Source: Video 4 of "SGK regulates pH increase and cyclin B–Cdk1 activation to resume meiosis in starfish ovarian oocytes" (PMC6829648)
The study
The authors isolate fully grown oocytes of the starfish Asterina pectinifera, arrested at prophase of meiosis I with a large nucleus called the germinal vesicle (GV). They add the maturation hormone 1-methyladenine (1-MA) and test how signalling and intracellular pH (pHi) affect what follows.

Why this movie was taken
It is one of a set comparing oocytes in normal artificial seawater with oocytes whose pHi is held at about 6.7, 7.0 or 7.2. This one is the 7.2 clamp (label in frame), a value similar to that of isolated oocytes after 1-MA. The clamp uses sodium-free seawater containing ammonium acetate, applied for 20 min before 1-MA. One oocyte is shown in a single panel by transmitted light (DIC), with no fluorescent marker, at 23°C. Focus is on the equatorial plane of the GV and was not changed. Images are 10 s apart; the printed clock is time relative to 1-MA addition, from -3 min to 55 min. Scale bar 25 µm.

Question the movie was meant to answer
At this clamped pHi, how do the GV region and the surrounding granular cytoplasm look over time after 1-MA, and when does any change occur?

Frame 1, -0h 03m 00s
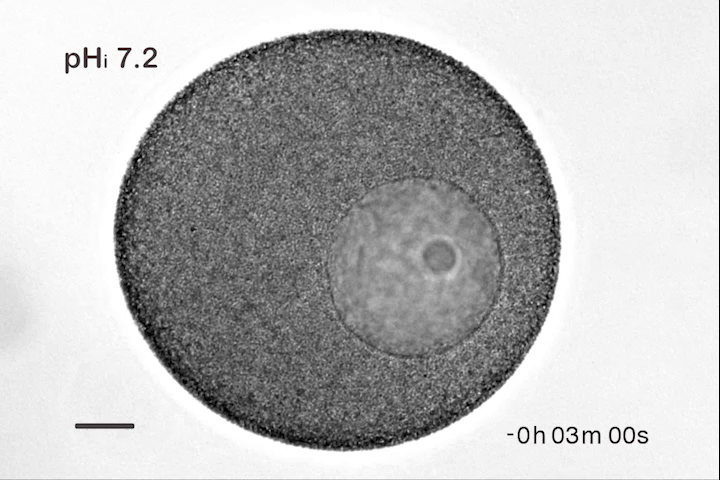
This fully grown starfish oocyte is held at prophase of meiosis I, with its chromosomes kept inside a very large nucleus, the germinal vesicle (GV). By the scale bar, the cell is about 190 µm across and the GV about 73 µm. The GV lies off-centre, near the cortex, and in starfish that nearer side marks the animal pole, where the polar bodies later form. Yolk granules and other organelles crowd the cytoplasm and scatter light, whereas the intact envelope excludes them, so the nucleoplasm looks smooth and clear around one round nucleolus.

From other work, 1-MA acts through Gβγ and PI3K to SGK, which phosphorylates Cdc25 and Myt1 and so activates cyclin B–Cdk1 (PMC7072822). Cdk1 then dismantles the envelope (GV breakdown). SGK also drives Na+/H+ exchange, which raises pHi; Cdk1 activation does not need that rise, but chromosome transport and spindle formation do (PMC7072822). Sodium-free seawater removes the exchanger's substrate, and ammonium acetate sets pHi near 7.2, so the movie asks how the GV and its surroundings behave when pHi is imposed in advance.

Three minutes before hormone, the oocyte is still arrested: the envelope is a sharp, continuous outline, the nucleolus is distinct, and no granules have entered. The clamp, already well into its 20 min, has therefore not visibly broken down the GV by itself.

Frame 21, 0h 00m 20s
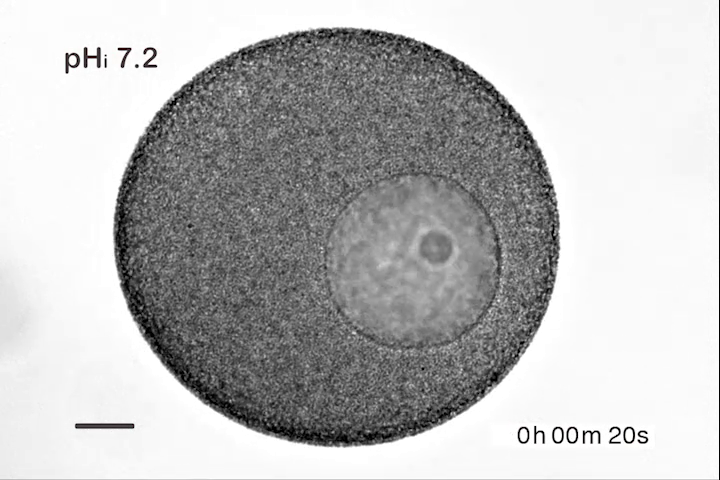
The oocyte stays arrested through the rest of the pre-hormone period and has now had 1-MA for only about 20 s, too briefly for a visible nuclear response. The GV keeps its size, its continuous outline and its round nucleolus, and the envelope still keeps yolk granules out. Faint mottling in the nucleoplasm shifts from moment to moment without a trend, as expected of material moving inside an intact nucleus.

These three minutes serve as the movie's own baseline: the clamp to about pHi 7.2 does not visibly start GV breakdown without hormone. From other work, receptor and Gβγ signalling starts quickly at the plasma membrane, but cyclin B–Cdk1 activation takes minutes more. Any signalling now under way is probably confined to the cortex and cytoplasm, where DIC cannot reveal it.

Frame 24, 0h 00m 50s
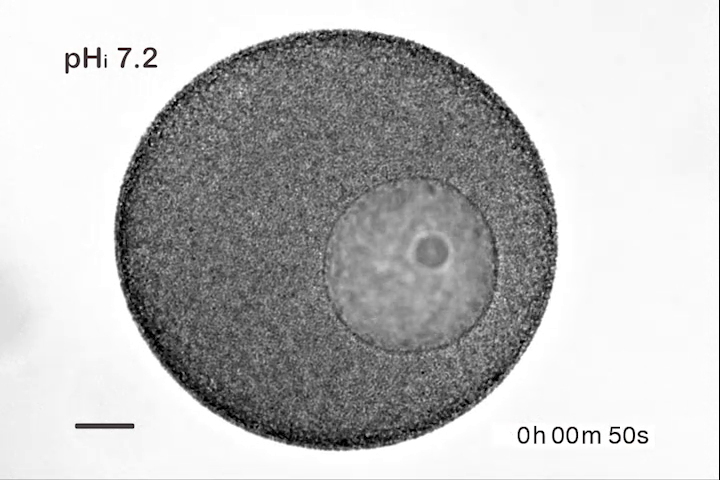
The oocyte remains at prophase arrest nearly a minute after 1-MA: the GV envelope is still a continuous barrier, the nucleolus is round and intact, and yolk granules stay outside the nucleoplasm. Cyclin B–Cdk1 has evidently not yet become active enough to open the envelope, even though pHi was already near 7.2 when hormone arrived. Having the pH in place early does not make the nuclear response immediate.

The whole cell drifts slightly, carrying GV and nucleolus along, and its outline may have rounded by about a micrometre. In other work, 1-MA reorganises cortical actin within minutes, so an early cortical response is possible. The change is close to the measurement limit, however, and a small roll of the cell after hormone addition would look similar. Underneath, Gβγ, PI3K and SGK signalling is probably building at the membrane and in the cytoplasm, unseen in DIC.

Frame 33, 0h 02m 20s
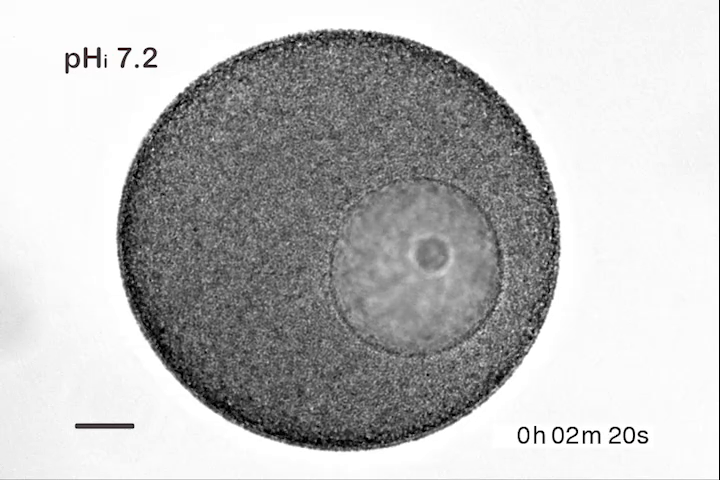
The oocyte is still in prophase arrest 2 min 20 s after 1-MA. The GV envelope remains a closed barrier about 73 µm across, the nucleolus is round and distinct, and yolk granules stay outside the nucleoplasm, with no gap or granule invasion at any point on the rim. Whatever cyclin B–Cdk1 activity has built up, it has not yet visibly opened the envelope, so a pHi already near 7.2 still leaves a lag of more than two minutes.

The cell and its GV shift together by only a micrometre or two, and the cytoplasmic granules keep their even texture, with no directed streaming. The cell outline does not round further, which weakens the earlier suggestion of an early cortical response to hormone. From other work, this lag is when SGK phosphorylates Cdc25 and Myt1 to bring on Cdk1 activation (PMC7072822). That is probably under way here, but DIC cannot show it.

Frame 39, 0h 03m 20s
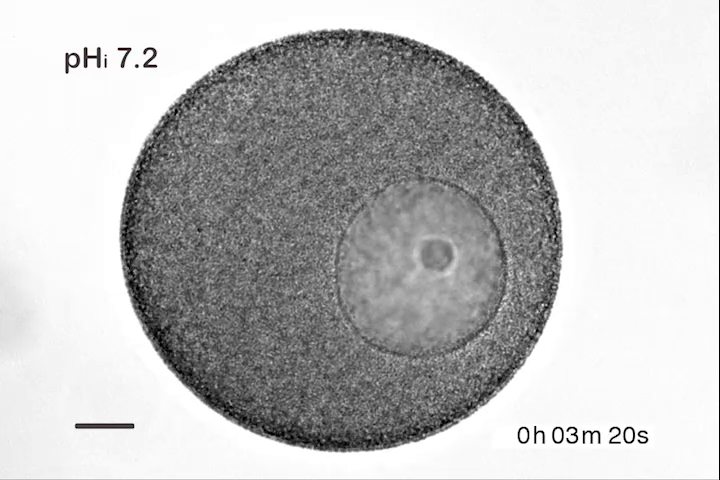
The oocyte is still arrested at prophase 3 min 20 s after 1-MA. The GV envelope stays closed and smoothly curved, the nucleolus remains round, and yolk granules are still kept out all the way round the rim, so cyclin B–Cdk1 has not yet visibly opened the envelope. At this imposed pHi, the lag now exceeds three minutes.

The GV and nucleolus shift together by about 2 µm toward the animal side, while the cell itself drifts about 1 µm the same way. The roughly 1 µm difference could mean the GV is edging toward the animal cortex, but a slight roll of the cell would look the same. Cytoplasmic granules keep their even texture, with no streaming or cortical contraction to suggest a force pushing the nucleus. SGK signalling is probably still acting on Cdc25 and Myt1, unseen in DIC.

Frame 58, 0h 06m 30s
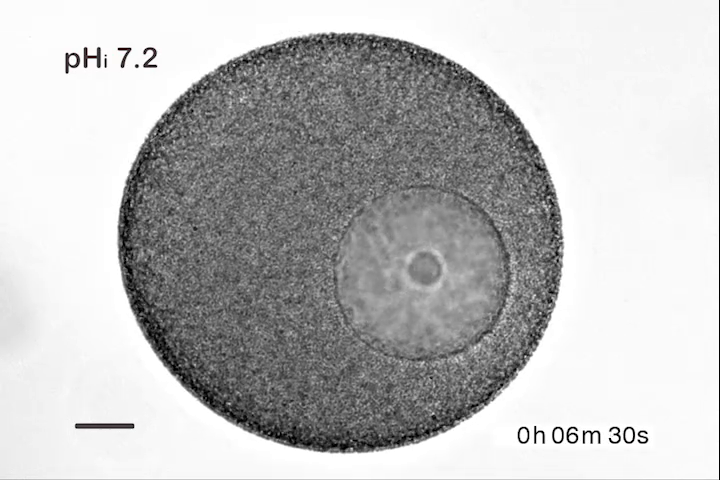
The oocyte remains arrested 6 min 30 s after 1-MA: the envelope is closed and still excludes yolk granules, and the nucleolus is round and distinct. Cyclin B–Cdk1 has therefore not visibly begun GV breakdown even with pHi already set. SGK signalling toward Cdk1 activation is probably continuing unseen.

Within the closed GV, the nucleolus moves gradually, ending about 6 µm closer to the nuclear centre than before, after correction for GV drift. The GV also becomes slightly rounder, from roughly 72 × 76 µm to 74 µm each way. The nucleolus may be moving through the nucleoplasm as the envelope relaxes, but rotation of the GV or a roll of the oocyte could produce both changes. A dark inclusion in the vegetal cytoplasm stays in view, which argues only against a large roll.

Relative to the cell, the GV centre comes only about 1 µm nearer the animal cortex, so the earlier hint of migration remains weak. The cytoplasm shows no directed streaming.

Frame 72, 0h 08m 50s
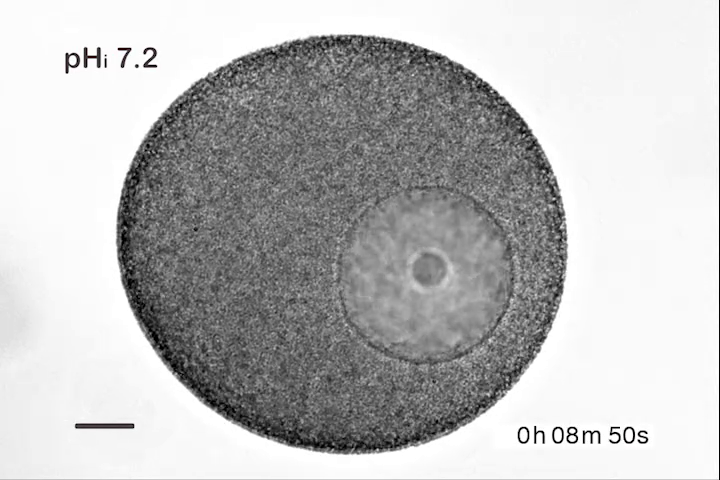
The oocyte is still arrested at prophase nearly nine minutes after 1-MA. The GV stays about 74 µm across with a distinct nucleolus, and no granules cross its rim, so cyclin B–Cdk1 has not visibly begun GV breakdown. The vegetal-side rim looks a little less crisp at the end, but yolk is still excluded there. With focus fixed, slight tilting of the GV explains this as well as early envelope weakening.

The nucleolus no longer approaches the nuclear centre: over the interval it shifts about 2 µm along with the GV. The nearest animal cortex shifts by a similar amount, keeping a gap of about 23 µm, so this interval gives no support to active GV migration.

The cell lengthens by about 3 µm along that direction and narrows slightly, which could be mild cortical relaxation or a small roll. Cdk1 activation is probably still building unseen, and an already imposed pHi of 7.2 has not removed this lag.

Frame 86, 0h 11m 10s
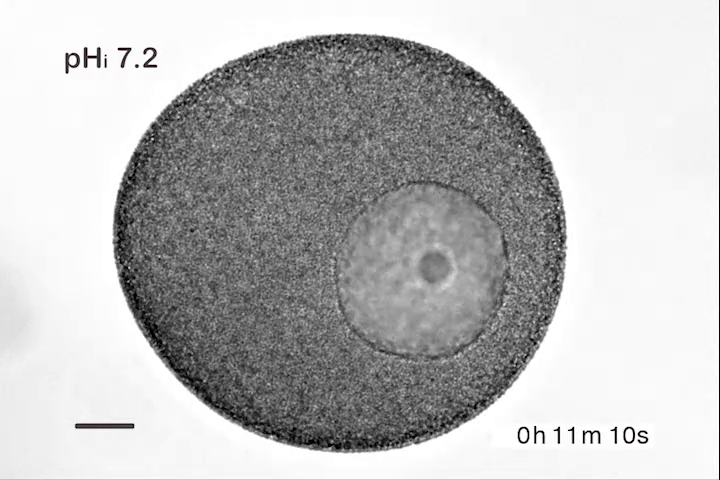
The oocyte still shows no clear GV breakdown more than 11 min after 1-MA. The envelope keeps yolk granules out, the GV remains about 74 µm across, and the nucleolus is present. The vegetal-side rim is crisp again, so its earlier softening was more likely focus or tilt than weakening.

The nucleolus and GV stop moving as one unit. The nucleolus first moves about 2 µm toward the animal side, then stays put while the GV shifts back from that cortex, widening the gap from about 23 to 25 µm. The nucleolus ends about 5 µm off-centre, which argues against steady centring and against GV migration toward the cortex.

The animal-side rim now has a small kink, and the edge of the nucleolus is slightly softer, but its body keeps its full contrast against the nucleoplasm, so there is no sign that the nucleolus is loosening. As Cdk1 activity rises, the envelope may be losing tension at the kink, but GV rotation or a focal shift fits as well. Only granule entry or loss of the rim would establish breakdown.

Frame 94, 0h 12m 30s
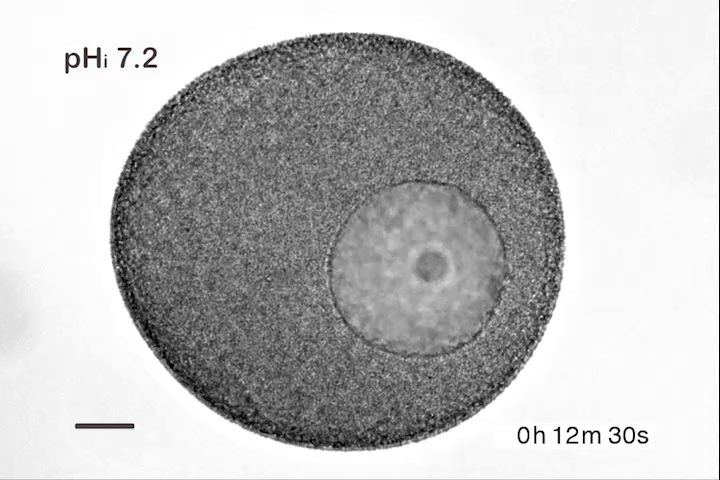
The oocyte still holds its GV closed 12 min 30 s after 1-MA. The envelope remains a continuous barrier about 74 µm across and no yolk granules have entered, so cyclin B–Cdk1 has not visibly begun dismantling it. With pHi already imposed near 7.2, the lag now exceeds twelve minutes.

The GV and nucleolus shift together by only 1–2 µm away from the animal side, mostly along with a slight drift of the whole cell. The gap to the nearest animal cortex stays near 25 µm and the nucleolus remains about 5 µm off-centre, so neither GV migration nor nucleolar centring gains support.

The animal-side rim is no more uneven than before, which weakens the earlier suggestion of lost envelope tension, and the nucleolus still stands out strongly from the nucleoplasm. The cytoplasmic granules show no directed streaming. SGK signalling is probably still acting on Cdc25 and Myt1 to bring on Cdk1 activation, a step DIC cannot show.

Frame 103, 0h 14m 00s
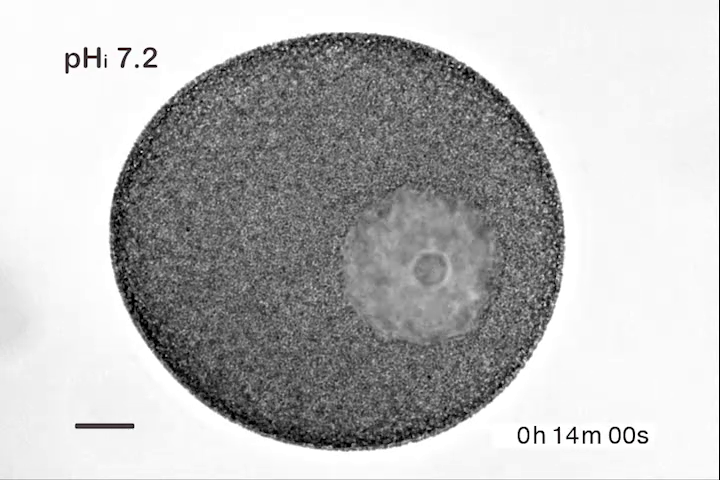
The oocyte has left prophase arrest: its GV envelope breaks down between about 13 min 00 s and 13 min 20 s after 1-MA. The rim first thins, then most of the sharp outline disappears within about 20 s, leaving a ragged border with a notch on the vegetal side. Granular cytoplasm then advances from all sides, shrinking the clear region from about 74 to 66 µm by 14 min. Granules just outside the border drift inward at about 1 µm/min, more slowly than the border itself, so cytoplasm both converges on the nuclear space and infiltrates its edge. This rules out a simple focal shift.

Cyclin B–Cdk1 has evidently passed the level needed for breakdown. In other starfish work, nuclear pores start to disassemble, then a transient actin shell ruptures the membranes within about two minutes (PMC7028370). The long lag and abrupt rim loss fit that sequence, though DIC shows neither pores nor actin.

Yolk granules have not yet mixed into the centre, probably because the nucleoplasm is gel-like. The nucleolus stays round, about 14 µm across, so it outlasts the envelope, but it stands out about 40% less from the surrounding nucleoplasm than at 12 min 30 s. The animal-side unevenness I discounted may have been early weakening after all.

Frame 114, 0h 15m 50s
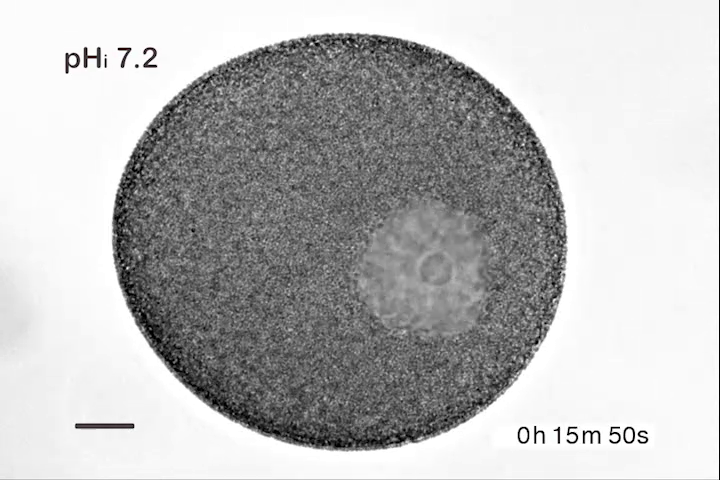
The oocyte continues past GV breakdown as granular cytoplasm closes in on the former nuclear space. The clear region shrinks from about 66 to 55–60 µm across by 15 min 50 s, slightly more slowly than just after the envelope failed. Relative to the cell, its vegetal-side border advances about 6–7 µm and its animal-side border only 3–4 µm, and the nucleolus shifts about 2 µm toward the animal pole. Soluble nuclear contents are probably spreading between the advancing yolk granules, but DIC cannot track them.

The centre remains largely granule-free, while granules just outside the border drift inward at roughly 0.5–1 µm/min. In other starfish work, an actin meshwork fills this space and contracts isotropically from 2 to 8 min after breakdown, with anchorage to the animal cortex giving it direction (PMC5788506). The timing and slight animal-directed shift here would suit that, but uneven invasion by cytoplasm would look similar.

The nucleolus stays about 14 µm across but its contrast halves again during this interval: its interior pales toward the surrounding nucleoplasm, leaving a darker outer shell. It is probably starting to disassemble under Cdk1 activity, though a focal drift could add to the dimming. Away from the GV, the cytoplasm shows no directed streaming.

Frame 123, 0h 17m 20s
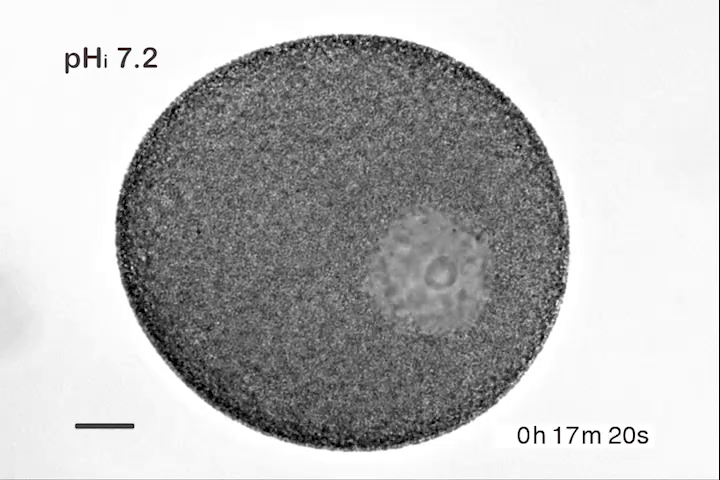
The oocyte keeps filling its former nuclear space with granular cytoplasm, more gradually than just after the envelope failed. The clear region falls from about 55–60 to 52–55 µm across. After correction for cell drift, its vegetal-side border advances about 2–3 µm, while the border nearest the animal cortex moves 1 µm or less. Granules just outside the border still creep inward at about 0.5 µm/min.

This asymmetry would suit an actin meshwork contracting toward the animal pole, as known from other starfish work. The nucleolus moves about 1 µm the same way relative to the cell, continuing its earlier shift, but the displacement is small and uneven cytoplasmic invasion fits equally well. Inside, the remaining nucleoplasm looks more mottled, probably because nuclear and cytoplasmic material are beginning to mix.

The nucleolus does not recover its lost contrast. It remains about 14 µm across, but its interior is now as pale as the nucleoplasm or paler, inside a darker rim, so it looks hollow rather than solid. This suggests that its core is losing material before its outer shell. The vegetal inclusion moves only with the drifting cell, so the distant cytoplasm shows no streaming.

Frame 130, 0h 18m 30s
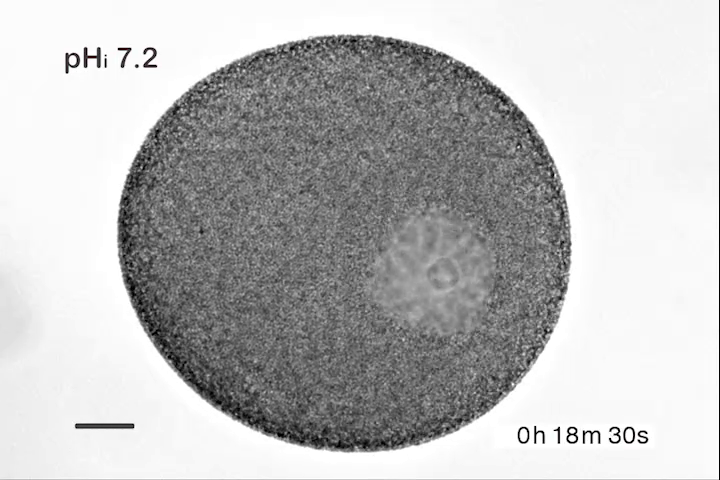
The oocyte's invasion of its former nuclear space has slowed almost to a halt: the clear region remains about 51–53 µm across, against 52–55 µm before. The border facing the vegetal cytoplasm advances at most 1–2 µm after correction for cell drift, so the earlier animal-directed asymmetry persists only weakly, close to the measurement limit.

Inside, the remaining nucleoplasm changes more than its size does. Its irregular mottling becomes streakier, with pale spokes running outward around the nucleolus. These may be strands of nucleoplasmic gel separated by fingers of entering cytoplasm, or material aligned by a contracting actin meshwork; DIC cannot tell which, and a slight focus change could accentuate the pattern.

The nucleolus keeps its size, about 14 µm across, but its rim weakens around the pale interior, continuing the stepwise loss of contrast since the envelope failed. Progressive disassembly explains this better than a passing focus change. It moves only about 1 µm, with the drifting cell, as does the vegetal inclusion, so neither bulk transport toward the animal pole nor cytoplasmic streaming is evident in this interval.

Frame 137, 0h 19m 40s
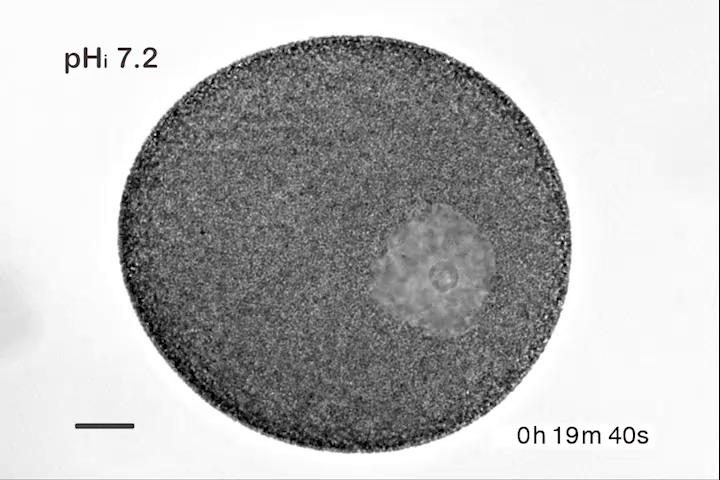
The oocyte has stopped filling its former nuclear space for now: granular cytoplasm advances no further, and the clear region measures about 52–55 µm across against 51–53 µm before, which is no real change. The border becomes more angular, with a blunt point toward the vegetal cytoplasm, which suggests local rearrangement of the boundary without net invasion. Cohesive nucleoplasmic gel probably still resists yolk granules, while soluble molecules may already be exchanging unseen.

The spokes around the nucleolus break up into patchy mottling within the minute. They were therefore short-lived, and local mixing explains them at least as well as a contracting actin meshwork.

The nucleolus, more than six minutes after the envelope failed, is reduced to a thin, round outline about 13–14 µm across with a pale, speckled interior; its contrast is now close to that of the surrounding mottling. It has kept its diameter while fading, so it seems to be losing substance rather than shrinking. It moves only about 1 µm, nearly all of it cell drift, so there is no further displacement toward the animal pole in this interval.

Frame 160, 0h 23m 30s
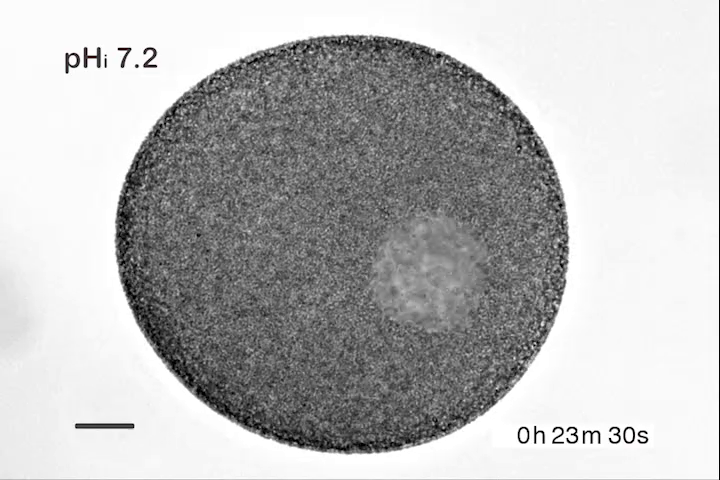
The oocyte now loses its nucleolus as a recognisable body, about nine to ten minutes after envelope failure. At 21 min only a thin rim around a pale core is left; the rim thins further from about 21 min 40 s and can hardly be made out by 23 min 30 s. It fades in place at nearly full diameter while the surrounding mottling stays visible, completing the gradual loss of contrast that followed breakdown, so disassembly fits better than slipping out of focus. From other work, Cdk1 phosphorylation shuts down and disperses nucleoli at M phase, which is probably happening here.

Granular cytoplasm also resumes its slow invasion: the clear region falls from about 52–55 to 50–52 µm and becomes rounder, losing its blunt vegetal point. After drift correction, the animal-side border retreats about 2 µm, while the vegetal-side border hardly moves once its point has rounded off. The earlier animal-directed asymmetry is therefore not continuing. In other starfish work, actin-driven contraction is followed only to about 8 min after breakdown (PMC5788506), so this late retreat says little about whether it acted earlier. A cohesive remnant of nucleoplasm evidently still resists yolk granules, and the vegetal inclusion still shows no streaming.

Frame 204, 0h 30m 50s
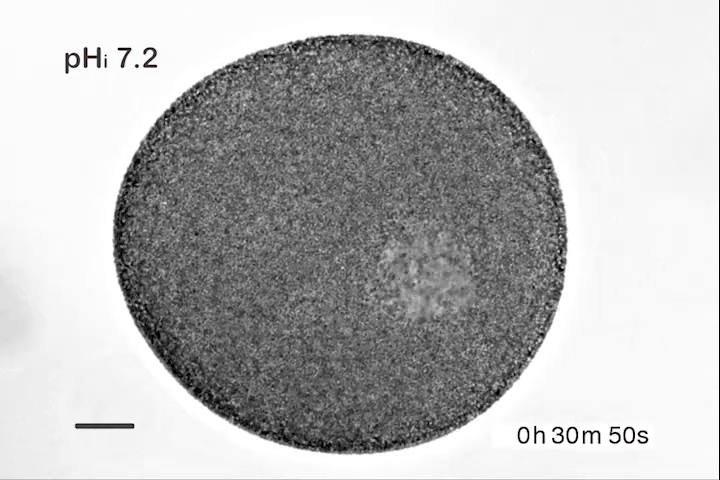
The oocyte is now mixing granular cytoplasm into the interior of its former nuclear space, about 17 min after envelope failure. The clear region falls from about 50–52 to 40 µm across. From about 26 min its border frays, and by 29–31 min dark granule-like patches interrupt the remaining pale nucleoplasm, whose granularity rises from about a third to about three-quarters of that in the surrounding cytoplasm. The cohesive remnant that kept granules out is therefore giving way, probably as its gel loosens and cytoplasm fingers inward. A gradual focal change could exaggerate the patchiness, but not easily the steady shrinkage.

After correction for about 1 µm of cell drift, the border retreats on all sides, by about 3–5 µm from the animal cortex and 7 µm or more from the vegetal cytoplasm. This inward convergence gives no sign of bulk transport to the animal cortex, although DIC cannot show whether an actin meshwork has moved the chromosomes. The nucleolus does not reappear, which strengthens disassembly over a focus effect. The vegetal inclusion moves only with the cell, so there is still no sign of streaming there.

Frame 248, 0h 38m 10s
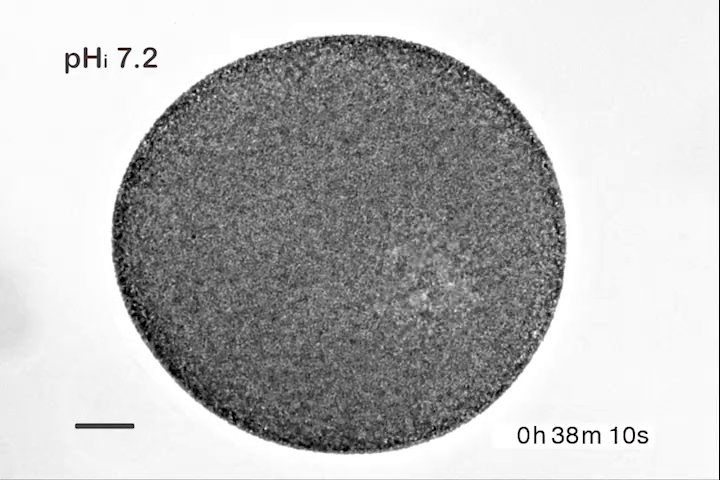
The oocyte now lets granules into the whole of what remained of its nucleoplasm, about 25 min after the envelope failed. Pale material is still fairly coherent near 32–33 min, but from about 34 min 30 s granular cytoplasm splits it into separate islands. By 38 min the zone is as finely granular as the cytoplasm around it, yet it is still paler, with roughly half the extra brightness it had at 23 min 30 s, spread as faint patches over the same 35–40 µm area. The remnant is therefore breaking up from within more than shrinking at its border, unlike the inward retreat before. Its gel has probably lost cohesion, letting yolk granules in while the last soluble material spreads out. A slow focus change could mute the patches, but surrounding granules stay sharp.

The islands stay in the former GV area rather than moving toward the animal cortex, so bulk transport remains unsupported. The vegetal inclusion moves only about 1–2 µm, giving no clear sign of streaming. In other starfish work, chromosomes are gathered into a spindle near the animal pole after breakdown; that may be happening here, but no spindle or polar body is visible.

